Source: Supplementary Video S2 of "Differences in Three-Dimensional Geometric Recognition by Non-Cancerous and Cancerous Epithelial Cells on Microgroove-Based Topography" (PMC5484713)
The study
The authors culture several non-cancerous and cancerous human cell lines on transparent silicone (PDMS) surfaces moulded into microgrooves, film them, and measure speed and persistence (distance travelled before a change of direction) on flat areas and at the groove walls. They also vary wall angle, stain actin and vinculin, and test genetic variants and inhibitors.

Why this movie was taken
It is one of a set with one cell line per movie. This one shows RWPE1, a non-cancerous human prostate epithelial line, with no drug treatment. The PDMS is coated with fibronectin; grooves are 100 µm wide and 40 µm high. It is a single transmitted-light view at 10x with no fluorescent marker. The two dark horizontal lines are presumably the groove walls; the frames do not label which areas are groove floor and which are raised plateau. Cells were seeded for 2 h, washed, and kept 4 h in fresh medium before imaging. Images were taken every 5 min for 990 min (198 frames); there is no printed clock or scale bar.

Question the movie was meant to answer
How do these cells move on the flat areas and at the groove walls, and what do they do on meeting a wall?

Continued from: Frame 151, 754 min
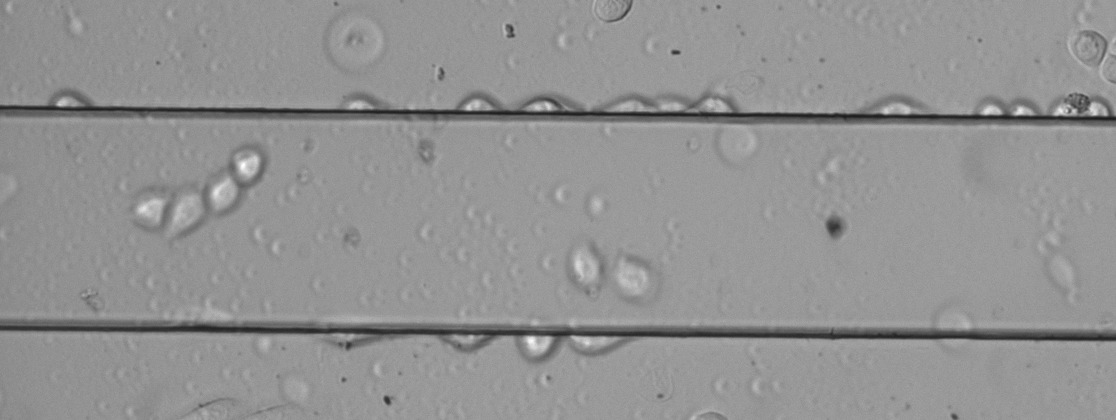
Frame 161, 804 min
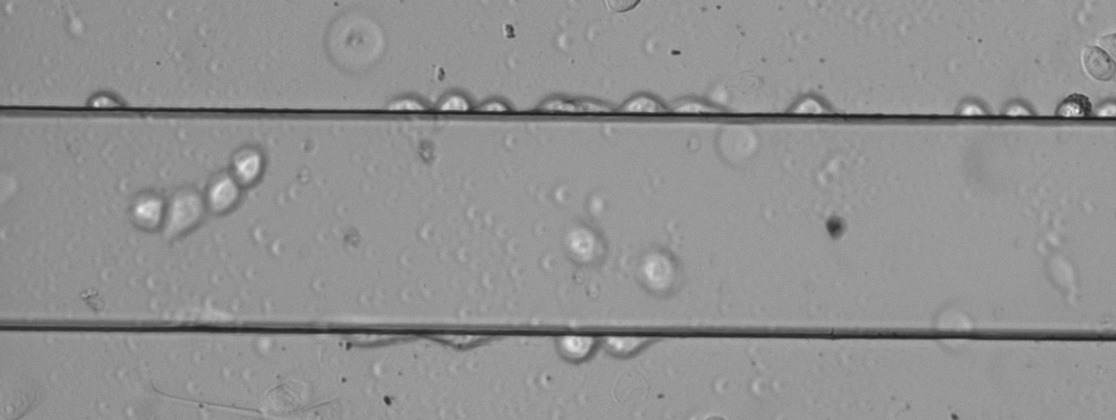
Overlapping wall cells again come apart rather than staying locked. The stacked leader and oncoming cell resolve into two domes by 779 min. One continues about 14 µm in the leader's original direction while the other lags, which favours passing, although unlabelled cells could have swapped identities. The next cell in the leader's direction overlaps the laggard by 794-804 min. The dome behind it also crosses the oncoming cell that had stalled: the two form one tall outline near 770-779 min, and by 789 min a dome leads on the far side while a flatter cell trails. The cell that left the crowd covers about 41 µm (0.8 µm/min) along free wall. On the opposite wall, the rounded cell accelerates after 779 min, gaining 18 µm; its tapered neighbour ahead gains 14 µm, while those behind barely move. None crosses.

On the strip, the pair moves apart from about 23 to 37 µm, mostly after 779 min. One cell loses its pointed tail and both round up, so contraction and adhesion release probably contribute. The chain stays put.

Flat surface still permits polarised crawling: on the outer area, a well-spread cell advances about 30 µm, trailing a long, thin tail that probably retains rear adhesions.

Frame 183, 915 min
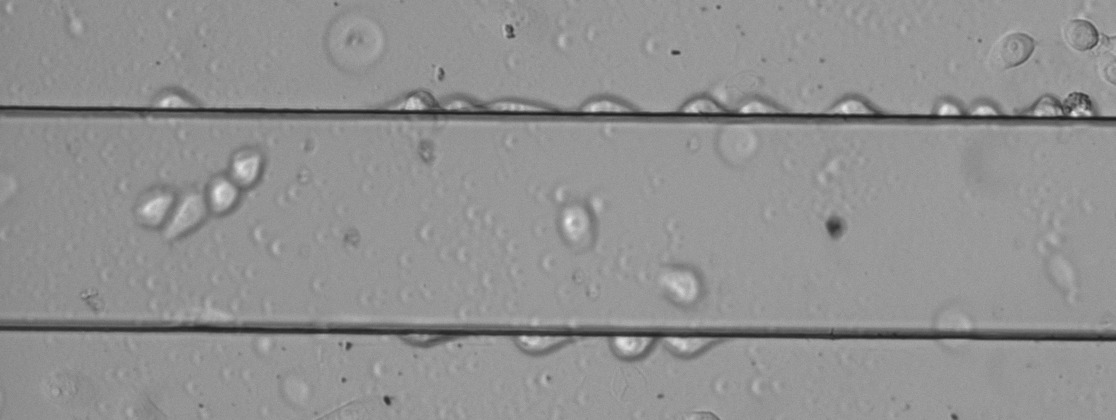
Meeting another cell now turns one wall cell around unambiguously. The cell that left the crowd advances about 17 µm until 839 min, stalls against an oncoming dome, then reverses after 859 min and covers about 37 µm back (0.66 µm/min). The two domes never merge, so rebound fits better than passing: its front probably collapsed at contact and a new one formed on the free side. The next cell along, which had been heading the same way and had also stalled, turns too and follows by about 31 µm. The stacked pair separates by 859 min. Farther back, the leader's dome runs into two oncoming cells in turn and disappears into them, making first one outline and then a tall stack at 874-905 min. Another cell emerges past the granular body, advances, then backs up about 7 µm near its neighbours.

On the opposite wall, all four keep one heading (roughly 20-37 µm); those lagging earlier now catch up. None crosses.

On the strip, the pair parts to about 56 µm. One cell spreads, compacts and stalls after 879 min, still about 20 µm from the wall. The chain stays put.

On the outer area, a cell stretches into a spindle, its rear tip close to a neighbour, then its body jumps forward and rounds up, probably by rear release.

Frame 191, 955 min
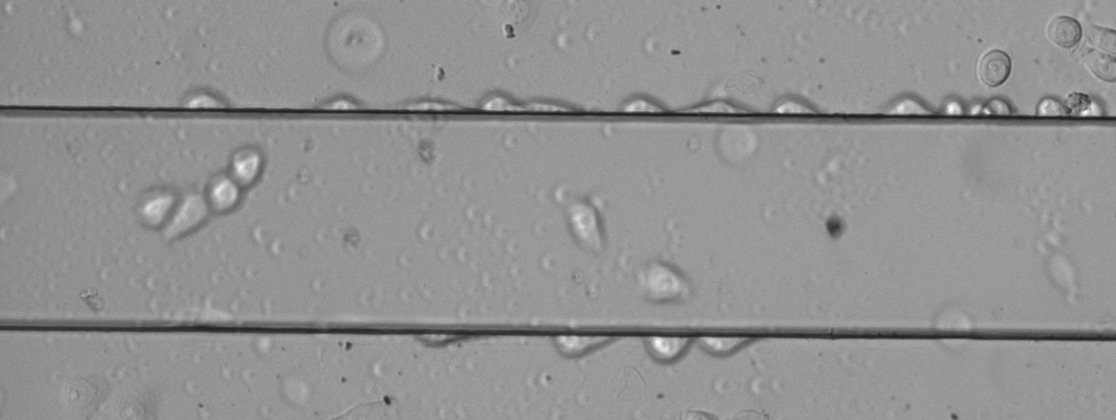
A wall crowd again separates with cells going opposite ways, while most others keep their polarity. On one wall, the tall, stacked outline resolves by 930 min: one cell heads on against its neighbours' flow, covering about 34 µm, and the cell left behind flattens in place. The departing cell takes the leader's old direction and emerges where the leader would be after sliding past both, so passing is the simplest reading, though a turn by the other cell is possible. Most neighbours gain 15-18 µm the other way. The cell that rebounded earlier holds its new heading for another 27 µm (0.67 µm/min), so its repolarisation lasts. Near the granular body, an overlapped dome splits into two by 935 min; one moves away from that body toward the two small domes that have long sat there, which draw closer together and look rounder. On the opposite wall, the three domed cells gain 14-17 µm together, the thin one less. None crosses.

On the strip, the stalled cell respreads, extends a thin edge toward its partner and shifts about 7 µm, narrowing their separation to about 45 µm; the partner tapers toward it. Attraction remains unproven. The chain stays put.

On the outer area, a cell moves about 13 µm, pointed end first, toward the wall but has not reached it.

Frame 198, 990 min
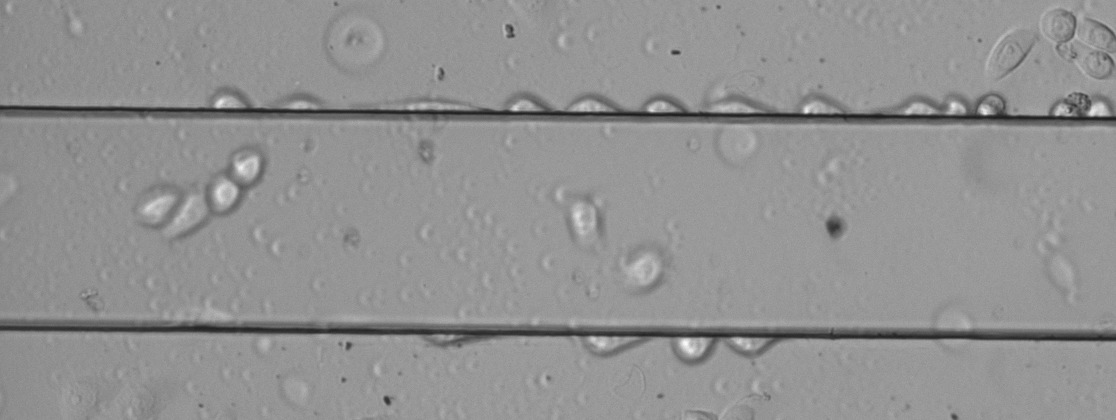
The wall-bound cells end the movie still polarised along their walls and still confined to them. Opposite one wall, three domed cells gain another 12-15 µm together and the thin one about 5 µm. On the other, most go the same way by 6-13 µm. One long, thin cell compacts into a dome by 965 min and ends about 20 µm farther on, fitting contraction pulling its rear forward. Another keeps heading against this flow (about 20 µm), halving its gap to an oncoming dome to roughly 33 µm, without contact.

On the strip, the respread cell loses its pointed rear by 965 min, rounds up, then extends a curved, thin edge toward its nearly stationary partner. It shifts about 11 µm, so release and renewed protrusion probably alternate. The chain stays put.

On the outer area, a rounded cell elongates and moves about 10 µm away from the wall, which it had not visibly touched.

Across the movie, walls fix an axis and favour persistence, while contacts between cells often slow, reverse or reshuffle them; no cell clearly climbs.

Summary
RWPE1 cells appear to crawl by protruding at one end and retracting the other by contraction; these molecular steps are inferred. At the walls, this front-rear polarity lasts. From 0 to 271 min, two leaders travel about 160-170 µm along one wall, and a domed cell opposite goes about 130 µm the other way, without turning. A wall therefore favours an axis, not a direction.

As wall cells meet, they slow and queue (337-372 min), reverse (after 412 and 859 min), or overlap and emerge beyond one another, clearly by 432 min and probably by 141, 538, 663, 704, 754 and 789 min. Two cells briefly bulge over the wall line (about 402-452 and 613-754 min); both withdraw.

On the strip, four cells stay joined and nearly stationary throughout. Two others spread, round up, touch by 337 min, pivot and part by 477 min with sides exchanged, ending only about 24 and 30 µm from their starting sites. Outer-area cells show that flat surface permits crawling too, one advancing about 30 µm between 754 and 804 min.

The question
The movie answers partly. Cells at walls move persistently along them, usually at about 0.4-1 µm/min, and none clearly climbs (compare 0, 90 and 271 min). Turns mostly follow contact with other cells (412, 859 min). Single cells on the strip wander, change heading without visible contact and make little net progress (0, 271, 754, 990 min). In a related study, vertical walls likewise raised MCF10A speed and persistence over flat surface (PMC7145876).

The meeting itself is not clearly shown. Most wall cells were already there at 0 min, and the strip cells never reached a wall. The flat sample is small and mostly in contact, and plateau and floor are unlabelled. Wall cells appear in profile, so they may grip the vertical face, the corner or both. Each picture appears twice; if distinct pictures were really 5 min apart, all speeds double.

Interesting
1. Head-on contacts have different outcomes: queueing, reversal or passing, and passing seems common. Reversal, sticking and walking past are the known outcomes on narrow lines, and E-cadherin lowers the odds of passing in mammary cells (PMC5161303). Free wall behind a cell, height on the wall or junction strength may decide here. The reversal after 859 min and the passing at 432 min are convincing; other passings rest on outlines changing sides. Mosaic nuclear labels with a Rac reporter, with and without E-cadherin knockdown, would test this.

2. An outer-area cell pinches in two between 392 and 412 min, but the halves become one large cell by 563 min, with two nucleus-like outlines. This suggests failed abscission and a binucleate cell. I am fairly confident; fusion is possible. Live nuclear, membrane and midbody markers would distinguish these, and comparing flat dishes would show whether the substrate matters.

3. The four-cell chain hardly travels for 990 min, although one of its contacts swings round, whereas the neighbouring pair touches and separates. Stable junctions may suppress free edges and migration, but poor local adhesion is equally possible. I am sure of the immobility, not its cause. E-cadherin and vinculin imaging, followed by calcium chelation or laser separation, would test whether released cells move.

